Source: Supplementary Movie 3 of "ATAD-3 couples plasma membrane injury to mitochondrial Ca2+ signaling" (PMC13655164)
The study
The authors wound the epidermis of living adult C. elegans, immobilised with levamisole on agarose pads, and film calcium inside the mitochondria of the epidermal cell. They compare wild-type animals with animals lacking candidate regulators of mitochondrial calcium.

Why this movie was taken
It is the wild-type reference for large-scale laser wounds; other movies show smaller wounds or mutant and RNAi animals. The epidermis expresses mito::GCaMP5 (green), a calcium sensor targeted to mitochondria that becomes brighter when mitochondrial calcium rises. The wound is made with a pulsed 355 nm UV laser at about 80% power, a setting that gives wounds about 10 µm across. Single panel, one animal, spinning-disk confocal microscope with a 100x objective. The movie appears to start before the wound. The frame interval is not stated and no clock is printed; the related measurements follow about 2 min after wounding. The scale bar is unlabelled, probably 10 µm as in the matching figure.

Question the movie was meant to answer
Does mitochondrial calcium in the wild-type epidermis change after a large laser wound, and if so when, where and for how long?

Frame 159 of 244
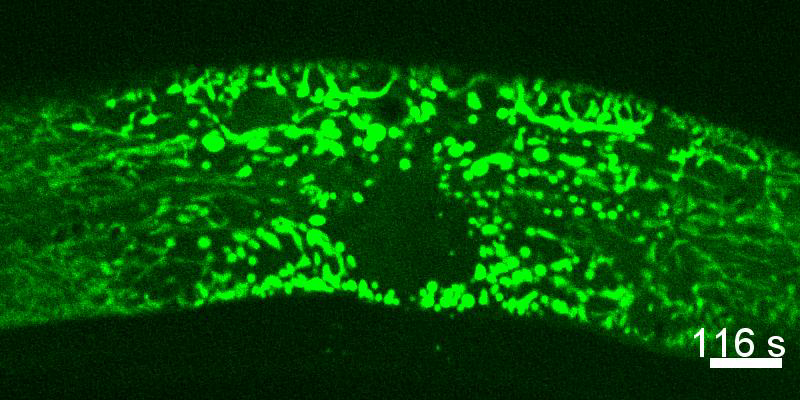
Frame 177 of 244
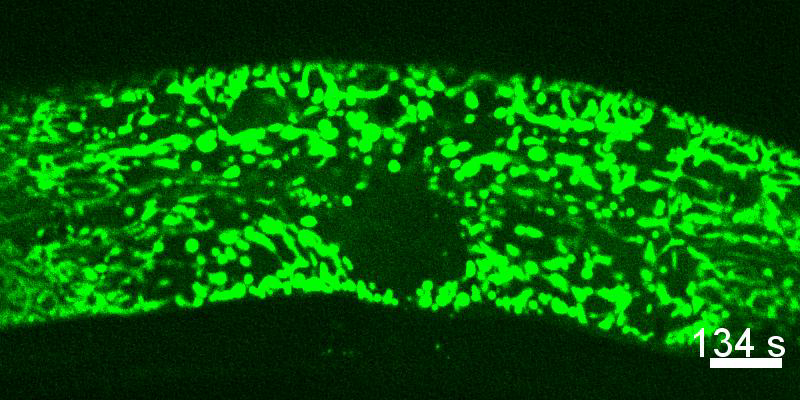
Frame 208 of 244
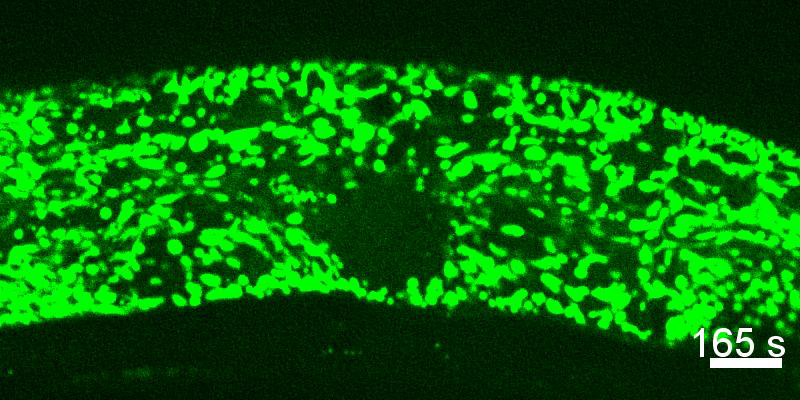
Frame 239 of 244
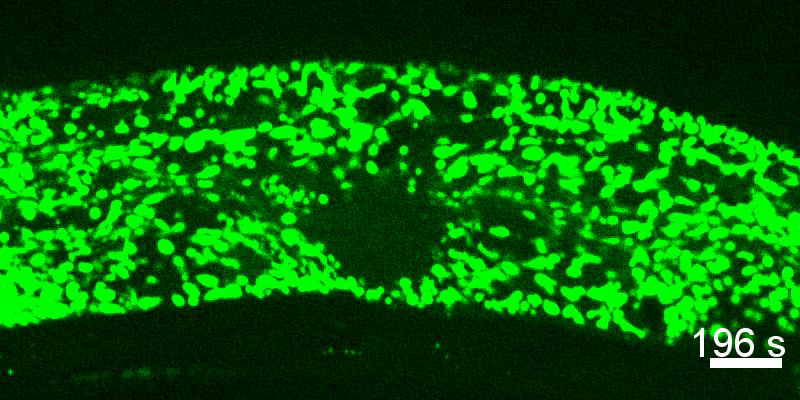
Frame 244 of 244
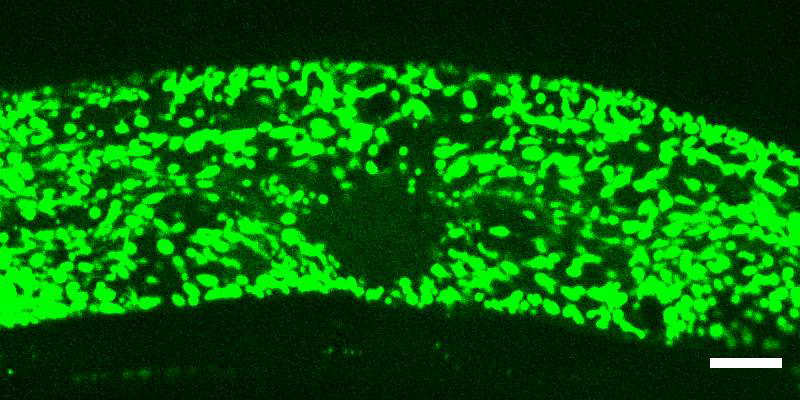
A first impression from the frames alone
The cytoplasm seems to darken as its mitochondria fill, while the wound area does not. From about 5 to 110 s the cytoplasm is hazy and the wound area is the darkest part of the tissue. By about 131-200 s (frames 174-244) gaps between loaded mitochondria look dark, and the wound area looks as bright as, or brighter than, many of them. A global display change would not reverse this contrast. Inference: mitochondria may be clearing the cytosolic calcium, so the late loading would act as a sink that ends the cytosolic signal. Alternatives are that bright mitochondria make the gaps look darker by eye, that dim out-of-focus tubules contributed to the earlier haze, or that cytosolic sensor is lost. The wound area may stay lit because it lacks mitochondria, or may just contain background.

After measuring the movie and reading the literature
Cytoplasm shows no net dimming as mitochondria fill
After a laser wound in worm skin, the faint glow between mitochondria shows no net dimming when they fill with calcium (only 20 of 40 gaps are dimmer at the end), so the film does not show that mitochondria clear calcium from the cytoplasm.

The test that would decide whether mitochondria drain the cytoplasm, a separate cytosolic sensor, does not exist in these data. What the film can say is against a net effect: of 40 gaps that stay free of mitochondria throughout, 20 are dimmer at the end than just before steep loading, and 20 are not.

A large wound sends a diffuse haze across the field in about 3 s, ahead of mitochondrial loading. Dark round bodies stand out in negative against it, so it is probably sensor in the cytoplasm. That is an inference, and the authors told reviewers no such signal was detectable. The haze loses about 30% of its excess before steep loading. As loading begins, none of 40 gaps falls; the median rises by 4.6 levels. Tiles that load early, mid or late share one haze trace.

Some measurements go the other way. From frame 160 to 239 the gap median drops from 61.4 to 54.9 while the wound area stays near 49. If the upward step at frame 153/154 comes from the instrument, this drop is the fair comparison and would suit a sink. Gaps chosen from late frames fall by 2.3, and distance-matched gaps fall by about 7, but those choices follow moving mitochondria. In Movie 5, 66 of 104 gaps fall, by only 1.2 levels.

The wound contrast narrows rather than reverses. Gaps darker than the wound go from 3 to 9 of 40, and are 0 to 2 of 40 at frames 177-208, where the reader saw the reversal; Movie 5 shows none. Mitochondria saturating around unchanged gaps explain the impression best: at 3x gain the gaps are lit.

Movie 4 loads within seconds, yet its gaps remain lit to the end, 13 of 37 falling. In the atad-3 RNAi animal a weak haze stays nearly flat.

Two cautions matter more. Movies 3 and 4 are very probably swapped: the text and Supplementary Figs 1c and 4f give wild type fast loading and mcu-1 delayed loading, the files show the opposite, and the figure's wild-type row looks like the Movie 4 animal. This animal is most likely an mcu-1 mutant. Also, loading slope and tissue motion change at frame 153/154 in Movies 3, 4 and 5, so printed times after 110 s may be wrong.

I put the sink at about 15%.

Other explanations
1. Mitochondrial sink (about 15%). For: the 160-to-239 fall, largest where mitochondria load in that interval and absent in already loaded Movie 4 (67.3 to 68.2); if the step at 153/154 is an instrument effect, this fall is the fair comparison. Against: no net change, 0 of 40 falling at onset, same trace in early and late tiles (diffusion could equalise them), Movie 4 gaps staying at about 62-68 from 13 s on with loaded mitochondria. The deciding test, a separate cytosolic sensor, cannot be run here.
2. Extrusion, or loss of a diffuse sensor, unrelated to mitochondria (about 50% for the early decay). For: decline starts by about 5 s. Against: in atad-3 RNAi Movie 6 the weak haze is nearly flat to 87 s (lower right 38.8, 37.5). Bleaching alone is unlikely: Movie 1 unloaded tissue 33.8 to 33.8, though that is mostly not haze.
3. Dim tubules counted as early haze, and mitochondria leaving chosen gaps (about 50% as contributor). For: late-chosen gaps fall in Movie 4 from 133 to 69, and the fall in the main movie disappears with symmetric choice.
4. Acquisition change at frame 153/154 (about 65%). Loading slope and gap level step together in Movies 3 and 4, weakly in 5; ten-frame displacement jumps from 0.21 to 2.0 px in 3 and 4 and 0.35 to 1.5 in 5. Against: Movie 5's gap step is small, background is unchanged, and no exact interval could be derived. Printed times after about 110 s may be wrong.

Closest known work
Nearest opened: PMC13197774 (passages opened): Mcu deletion in RBL-2H3 cells slows cytosolic calcium clearance, attributed mainly to altered PMCA extrusion. Same: asks whether mitochondria shape cytosolic decay. Differs: cell line, store-operated entry, dedicated cytosolic measurement. PMC13655164 (source, opened): delayed loading without MCU-1; same data, no gap measurement; states mitochondrial buffering of cytosolic calcium as established. PMC7044169 (passages opened): worm wound, GTL-2-dependent cytosolic calcium, MCU-1 uptake, fragmentation; passages read do not link loading to cytosolic decay. PMC8496184 (search opening only): MCU shapes cytosolic signals in mammalian cells. Left as new: nothing established about clearance; only the measurement that gaps show no net dimming in this animal, the haze, and the probable file swap.

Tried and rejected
Global display change: background steady across frames 148-160. Glare hiding a fall: halo ends near 5 px. Late-chosen gaps: biased, replaced by gaps mitochondria-free at all sampled frames from 91 to 239. Repeated frames: none. Exact frame interval after 153: not derivable from decorrelation.

